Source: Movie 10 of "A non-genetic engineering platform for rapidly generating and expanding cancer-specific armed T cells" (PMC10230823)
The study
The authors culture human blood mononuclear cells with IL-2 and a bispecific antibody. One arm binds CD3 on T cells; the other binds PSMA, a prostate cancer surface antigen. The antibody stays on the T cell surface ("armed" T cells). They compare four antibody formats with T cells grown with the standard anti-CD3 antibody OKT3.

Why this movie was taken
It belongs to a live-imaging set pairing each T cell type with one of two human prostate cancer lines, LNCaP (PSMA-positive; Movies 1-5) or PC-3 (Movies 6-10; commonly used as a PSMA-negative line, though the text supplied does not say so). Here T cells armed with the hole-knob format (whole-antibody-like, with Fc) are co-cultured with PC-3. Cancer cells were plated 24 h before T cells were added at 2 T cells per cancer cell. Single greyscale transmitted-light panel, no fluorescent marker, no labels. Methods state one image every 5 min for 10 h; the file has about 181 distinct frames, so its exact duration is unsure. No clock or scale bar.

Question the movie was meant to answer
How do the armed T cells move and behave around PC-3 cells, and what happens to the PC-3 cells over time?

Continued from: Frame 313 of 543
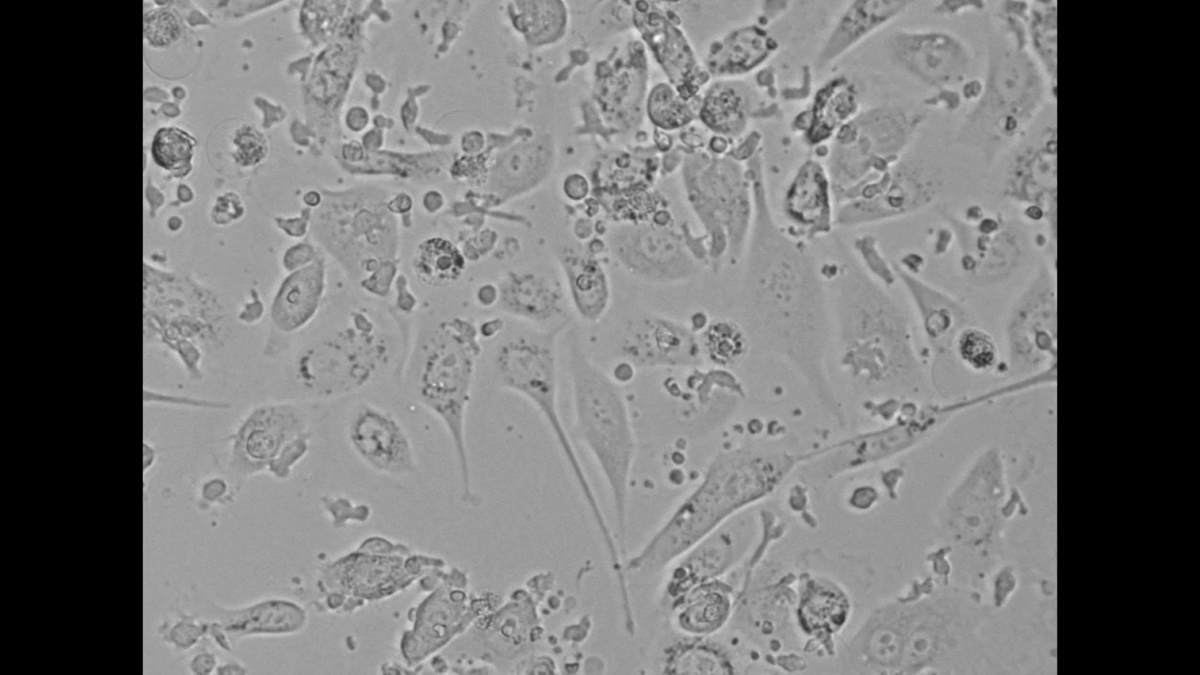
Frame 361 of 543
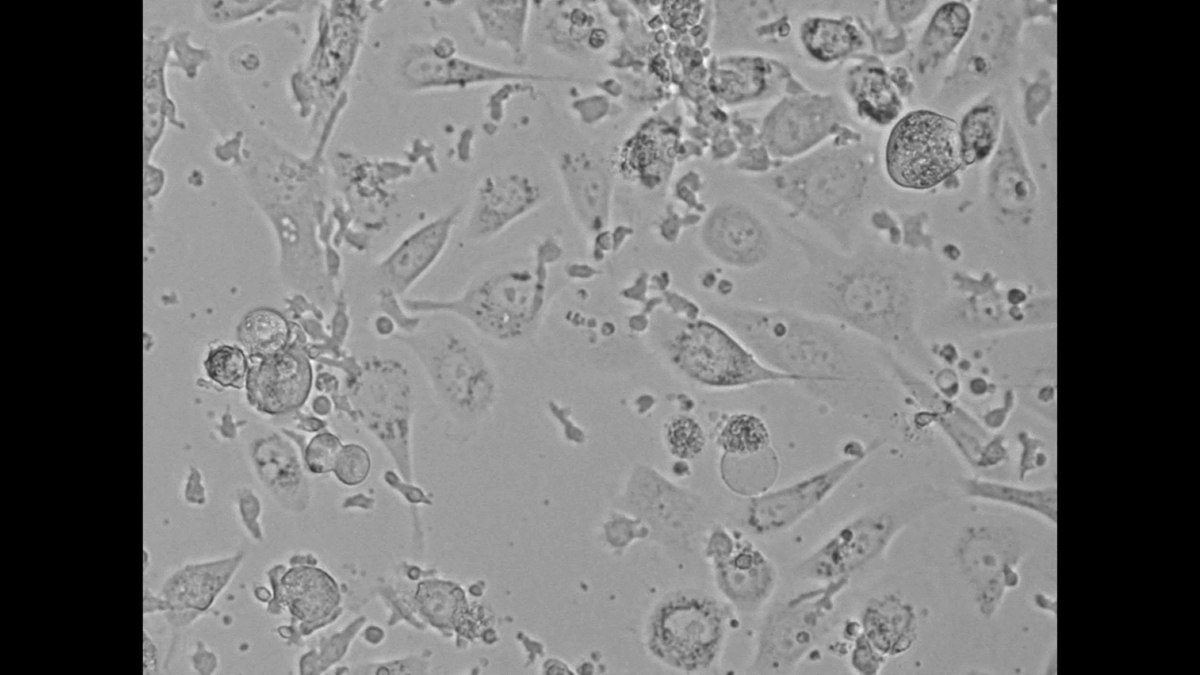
The PC-3 cells keep cycling and migrating, and T cell contact still rarely ends in visible lysis. An oval cell at the left, touched by T cells, quickly rounds into a smooth sphere. It holds this shape, and late in the interval two smaller spheres lie just below its last position, most likely its daughters. The long-tailed spindle finally releases its rear: the tail shortens into the body, which re-spreads, so adhesion turnover and actomyosin contraction still work.

A dark granular cell at the upper right compacts, stays briefly tethered to its neighbour by a thin thread, then moves away, alternating between elongated and round. Such active movement shows that this cell is alive.

At the lower left, the T cell-crowded cell spreads, then rounds again without lysing. Beneath a new dense clump of small cells, the upper-central granular cell rounds and becomes ragged, making T cell injury possible. The sphere cluster at left and a large granular sphere at upper right arrive abruptly, probably as detached cells carried in by the medium.

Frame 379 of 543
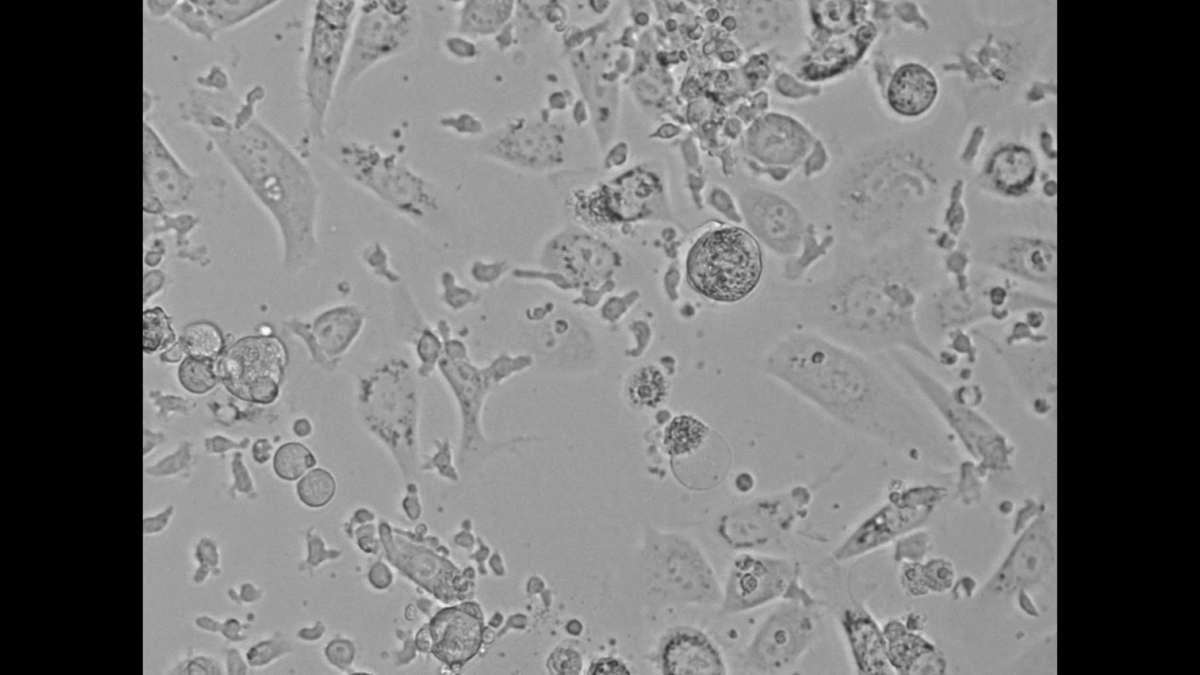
PC-3 cells are now losing anchorage as well as dividing, still without clear T cell lysis. The tapered central cell draws its body into a smooth sphere early on, with its tail thinning to a fibre and then vanishing. Late in the interval a similar sphere appears well to the right, then leaves the field. This is probably the same cell, detached and carried by the medium. Mitotic rounding could have loosened it; injury is less likely, since few T cells touch it and its outline stays sharp. The large granular sphere jumps to the field's centre, then lodges there, intact and undivided.

At the lower left, two T cell-crowded cells press together, then separate into an elongated and a round body, both intact despite long contact. The ragged upper-central cell also persists while the T cell clump above it broadens, so damage there remains unproven. The two presumed daughters at left stay round, suggesting slow re-attachment. An upper-right granular cell rounds smoothly, possibly entering mitosis.

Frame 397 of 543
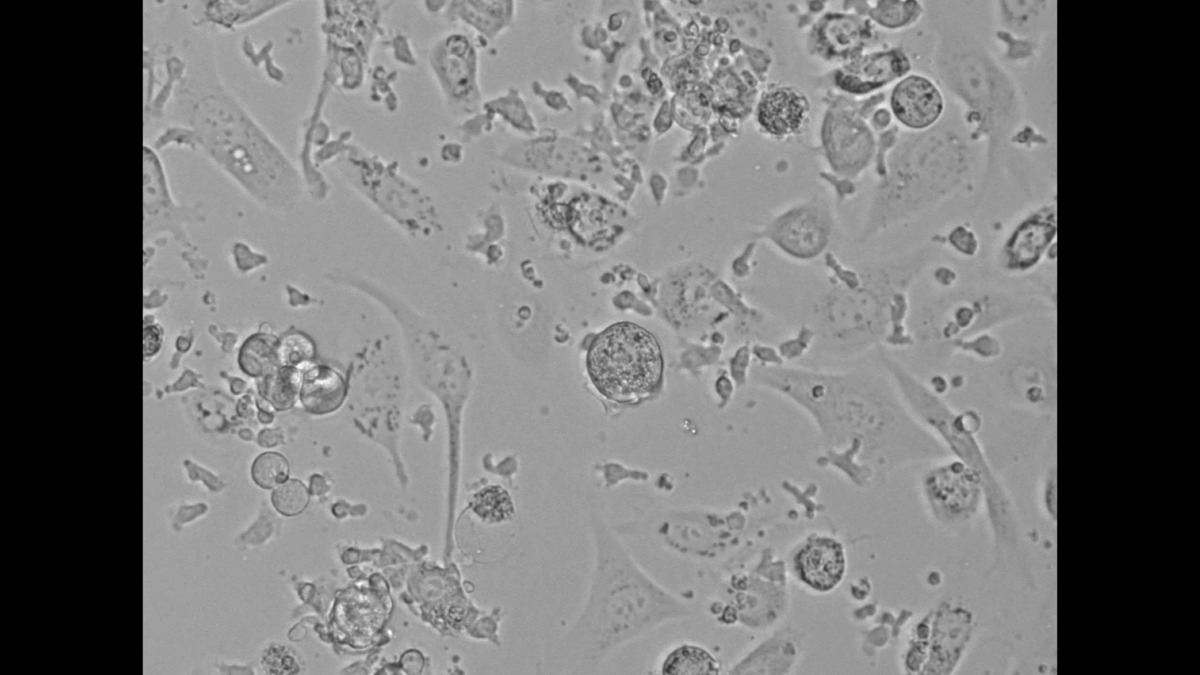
The strongest sign of T cell-associated injury so far appears at the lower left. The round cancer cell there, long crowded by T cells, begins to bleb early in the interval, smooths briefly, then becomes a ragged mass of bright vesicles and blebs, with T cells packed around it. This weakens my repeated reading that prolonged contact there is harmless, though mitotic blebbing remains possible. Its elongated partner shortens into an irregular, T cell-fringed body.

Elsewhere PC-3 behaviour stays active. The branched cell left of centre becomes a long bipolar spindle with a fan at one end and a taut tail, as in directed migration. Two dark granular cells at the lower right round up, one of them shifting as it does so; mitosis or weakening adhesion could explain this.

The large sphere gathers T cells, then comes loose from its neighbour and moves on, still intact and undivided, so contact alone does not lyse it. The upper-right round cell also remains undivided. A small oval cell at left apparently rounds into the sphere cluster, while the ballooned corpse drifts steadily away.

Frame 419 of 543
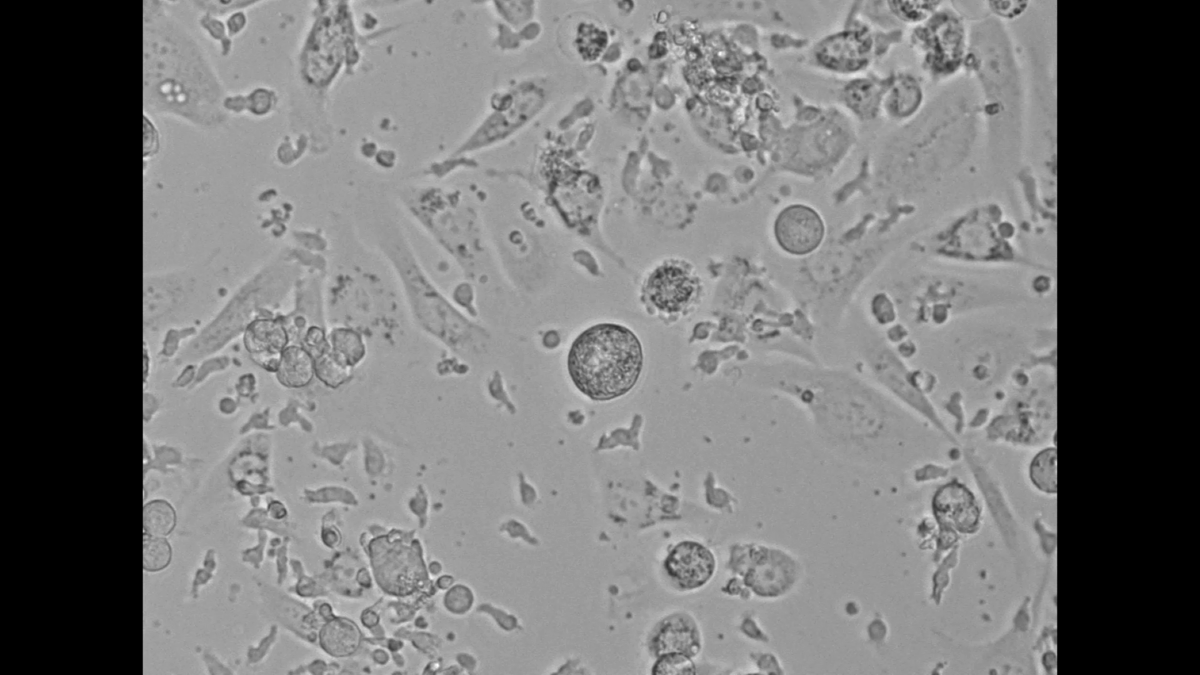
The PC-3 cells keep dividing beside what now looks like real damage under the upper-central T cell clump. The upper-right round cell splits early into two small daughters, confirming mitosis, and the tapered cell right of centre quickly becomes a smooth sphere and holds it, probably also entering mitosis.

The granular mass beneath the clump becomes coarser and more ragged, and small droplets appear nearby, suggesting cell fragmentation. A rough granular cell leaves the clump's edge and shifts steadily toward the large sphere, fringed all round by persistent blebs. Apoptosis with weak adhesion is likely, though blebbing migration remains possible; T cell killing is plausible but not shown.

The lower-left ragged mass comes away from its T cells in a single step and then leaves the field, so it has detached and its fate is unknown. Beside its old place two smooth round bodies, probably daughters, sit together until one flattens, so T cell crowding there does not stop cells attaching. The elongated partner becomes compact, still ringed by T cells. The spindle releases its tail, contracts and re-extends. The two presumed daughters at left drift away still round, so they were probably detached. The large sphere remains intact as T cells mostly leave its surface.

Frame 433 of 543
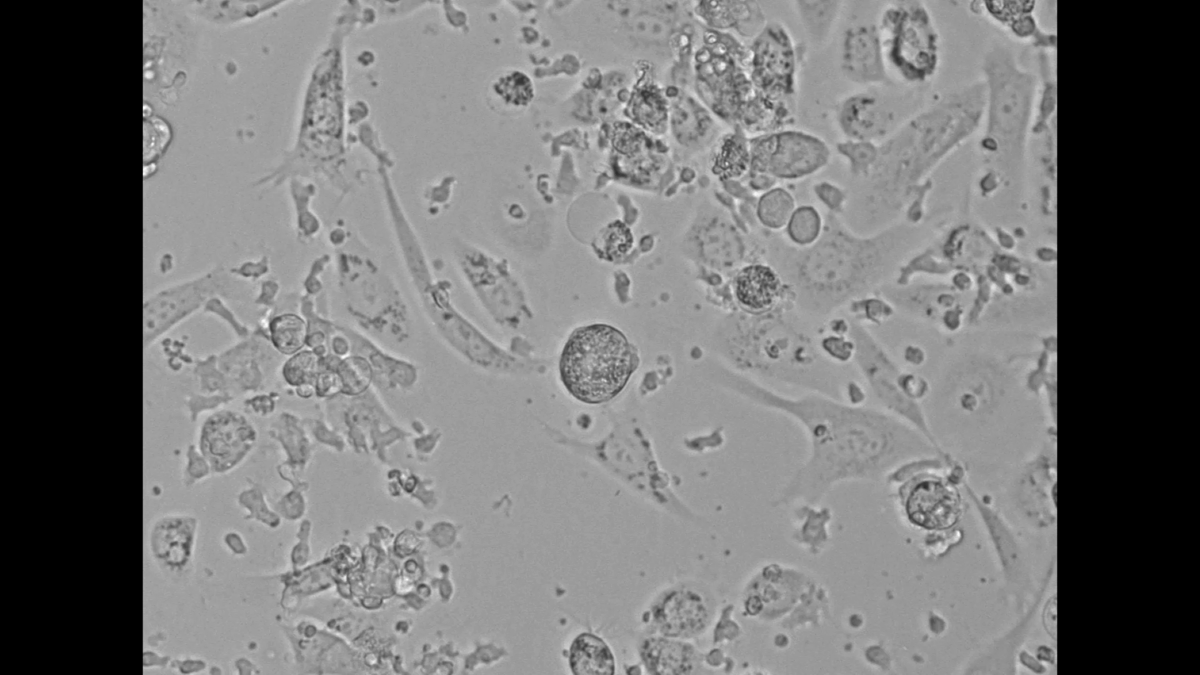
The system now shows both a completed division and stronger signs of T cell-associated breakdown. The smooth sphere right of centre cleaves almost at once into two daughters, confirming that its rounding was mitotic. They move slightly apart and stay round, not yet re-spread.

At the lower left, the compact cancer cell ringed by T cells loses its defined body and becomes a ragged cluster of vesicles and blebs. This second collapse there after long contact makes PSMA-independent T cell killing more plausible, though crowding hides the contacts and stress or spontaneous death remains possible. The rough blebbing cell condenses around a dark granular core and carries fewer blebs by the end; apoptotic condensation and recovery would both look like this. A ballooned corpse appears abruptly nearby, and a granular remnant in a faint balloon comes in at the lower edge beside the ragged cluster; both were probably carried in.

Left of centre, the spindle stretches much longer, and a flat cell below the large sphere polarises, so motility persists. The large sphere remains intact despite renewed small-cell contacts.

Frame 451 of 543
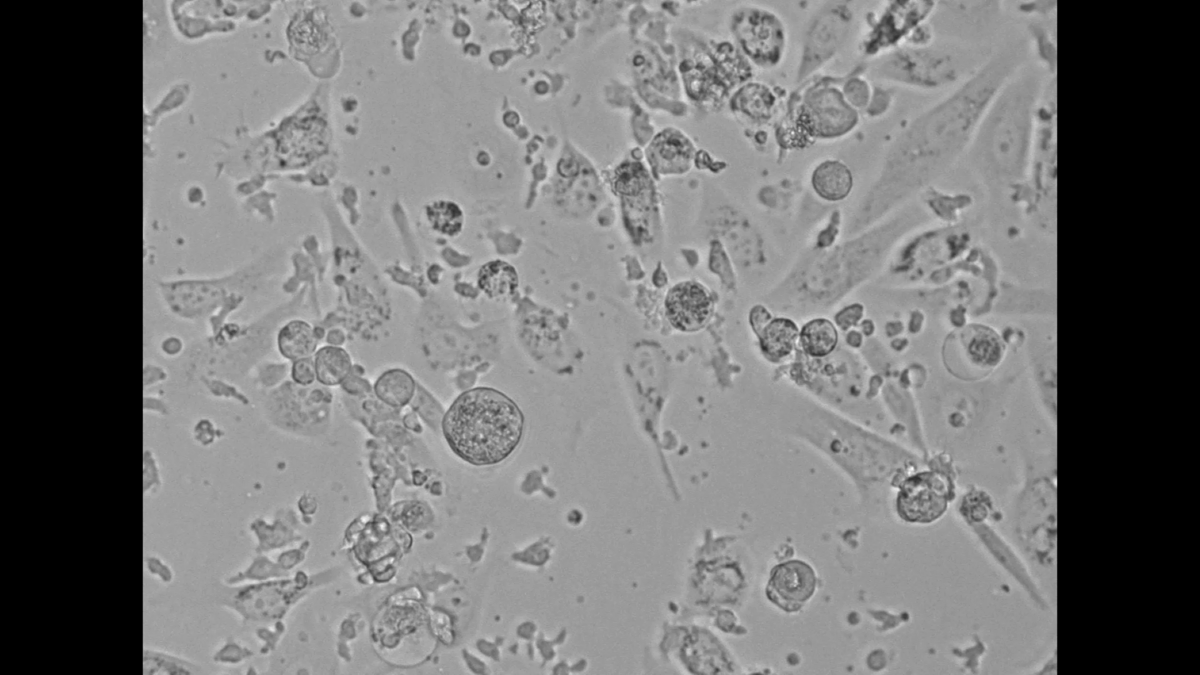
The collapsed lower-left cell does not recover, while detached and attached PC-3 cells still divide. It stays a knot of bright vesicles and blebs with small cells at its margin throughout, rather than smoothing over as most dividing cells here do, so death after long T cell contact is likely, and PSMA-independent killing is plausible. No individual lethal contact is visible, so spontaneous death remains possible. The granular remnant from the lower edge slides beneath it, its clear balloon now obvious; this loose corpse does not show where its cell died. The mass under the upper-central clump also breaks into bright vesicles, consistent with fragmentation.

Right of centre, a granular doublet arrives abruptly, already two-lobed, and separates into two round bodies, most likely daughters of a loosely attached dividing cell. A bottom-edge cell rounds up smoothly, perhaps entering mitosis. The rough blebbing cell ends as a sharp-edged sphere with fewer blebs, making apoptosis less certain. The long spindle retracts late, so its adhesions still turn over. The large sphere stays intact for most of the interval, then jumps toward the left sphere cluster, as an unanchored cell carried by the medium would.

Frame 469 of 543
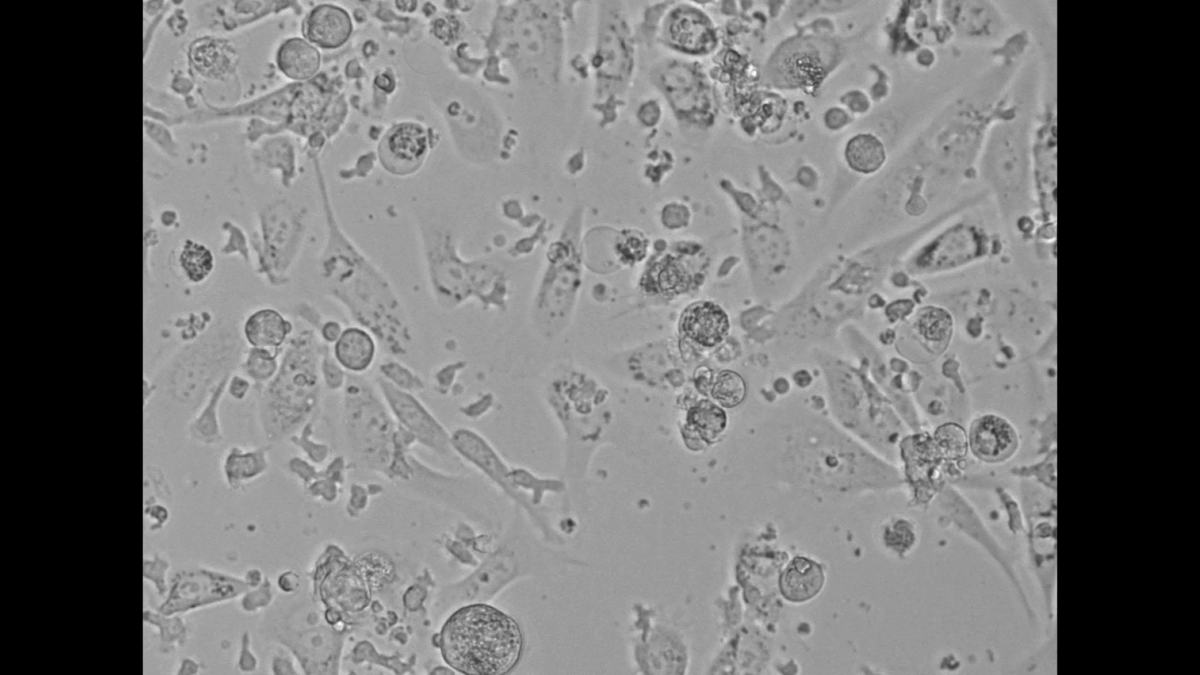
The PC-3 population shows re-attachment and possible breakdown side by side. One round cell of the left sphere cluster, beside the large sphere, becomes oval and then a spindle, ending in line with a second spindle, so at least some of these rounded cells were viable. A smooth round cell beneath the upper-central clump also re-spreads, carrying a dark granular mass that could be adherent or engulfed debris.

At the lower right, a round granular cell with small cells at its margin becomes two-lobed and then blebs heavily. Such lobed, blebbing bodies have mostly been dividing cells in this film, so cytokinesis is at least as likely as T cell injury. At the lower left the ragged mass persists unrecovered, while the balloon beside it soon moves off, as a loose corpse would.

The large sphere drifts downward intact. The right-of-centre daughters remain paired until late, then a similar, more vesiculated pair appears beside the rough sphere, probably the same cells displaced.

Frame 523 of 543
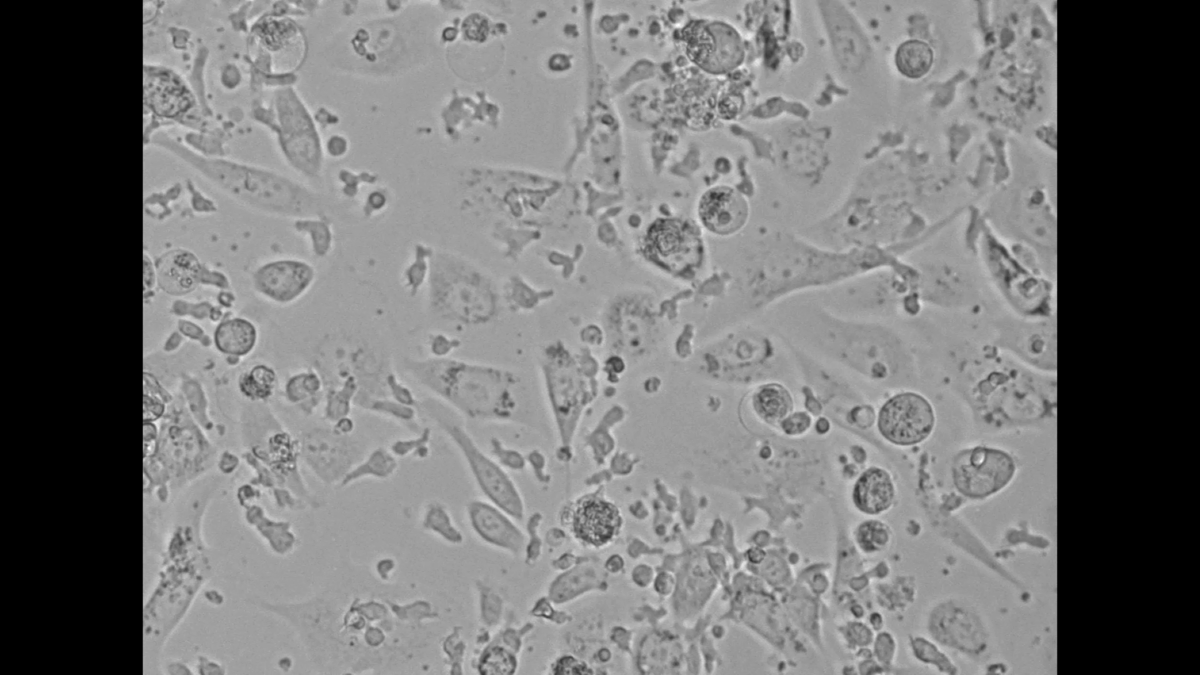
The attached PC-3 cells keep migrating and reshaping while loose or damaged bodies are redistributed around them. Right of the granular central cell, a cancer cell advances toward the upper-central clump, draws out a long tapered rear, then releases it and spreads flat, showing that its adhesion turnover still works. The long spindle left of centre turns, stretches, then shortens and broadens.

The granular central cell shrinks to a ragged core by mid-interval, then regains a compact rounded body with a spreading margin. This was reversible contraction, so ragged shape alone is not death. The re-spread cell with the dark mass carries it wherever it moves, which favours firm attachment or engulfment, and rounds again against the clump.

The lower-left ragged mass, still unrecovered, finally slides away to the left. The lower-right lobed body leaves early, so it was only loosely held and its fate is open. A ballooned corpse right of centre persists almost unmoved, while the large sphere exits intact. T cells gather on spread cells at the lower centre, without clear lysis.

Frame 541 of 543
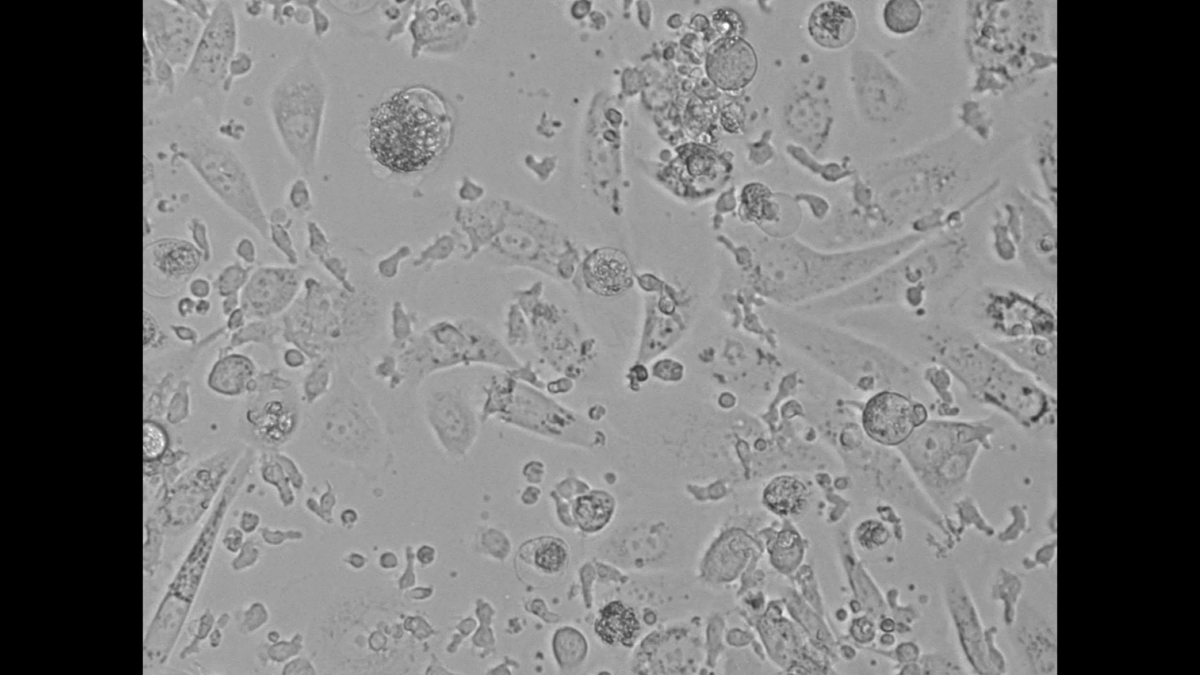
The PC-3 cells end the movie still attached, migrating and reshaping, and no contact with a T cell ends in visible lysis over this interval. At the right, a smooth oval cell flattens step by step into a polygonal cell beside an intact sphere, so its rounding was reversible. The central spindle draws in its tail and becomes a compact oval, while a flat cell below the granular central cell stretches into a tapered spindle that T cells then touch. Actomyosin contraction and adhesion turnover therefore still work.

The granular central cell creeps up to the clump and spreads an angular margin, further evidence that it is alive. The sphere beside it shifts around its edge, then comes away, so it was only loosely held. A ballooned corpse and a very large granular sphere arrive abruptly, probably carried by medium.

T cells still crawl and regroup. Overall, PC-3 survival fits scarce PSMA bridging, but isolated deaths cannot be assigned to T cells.

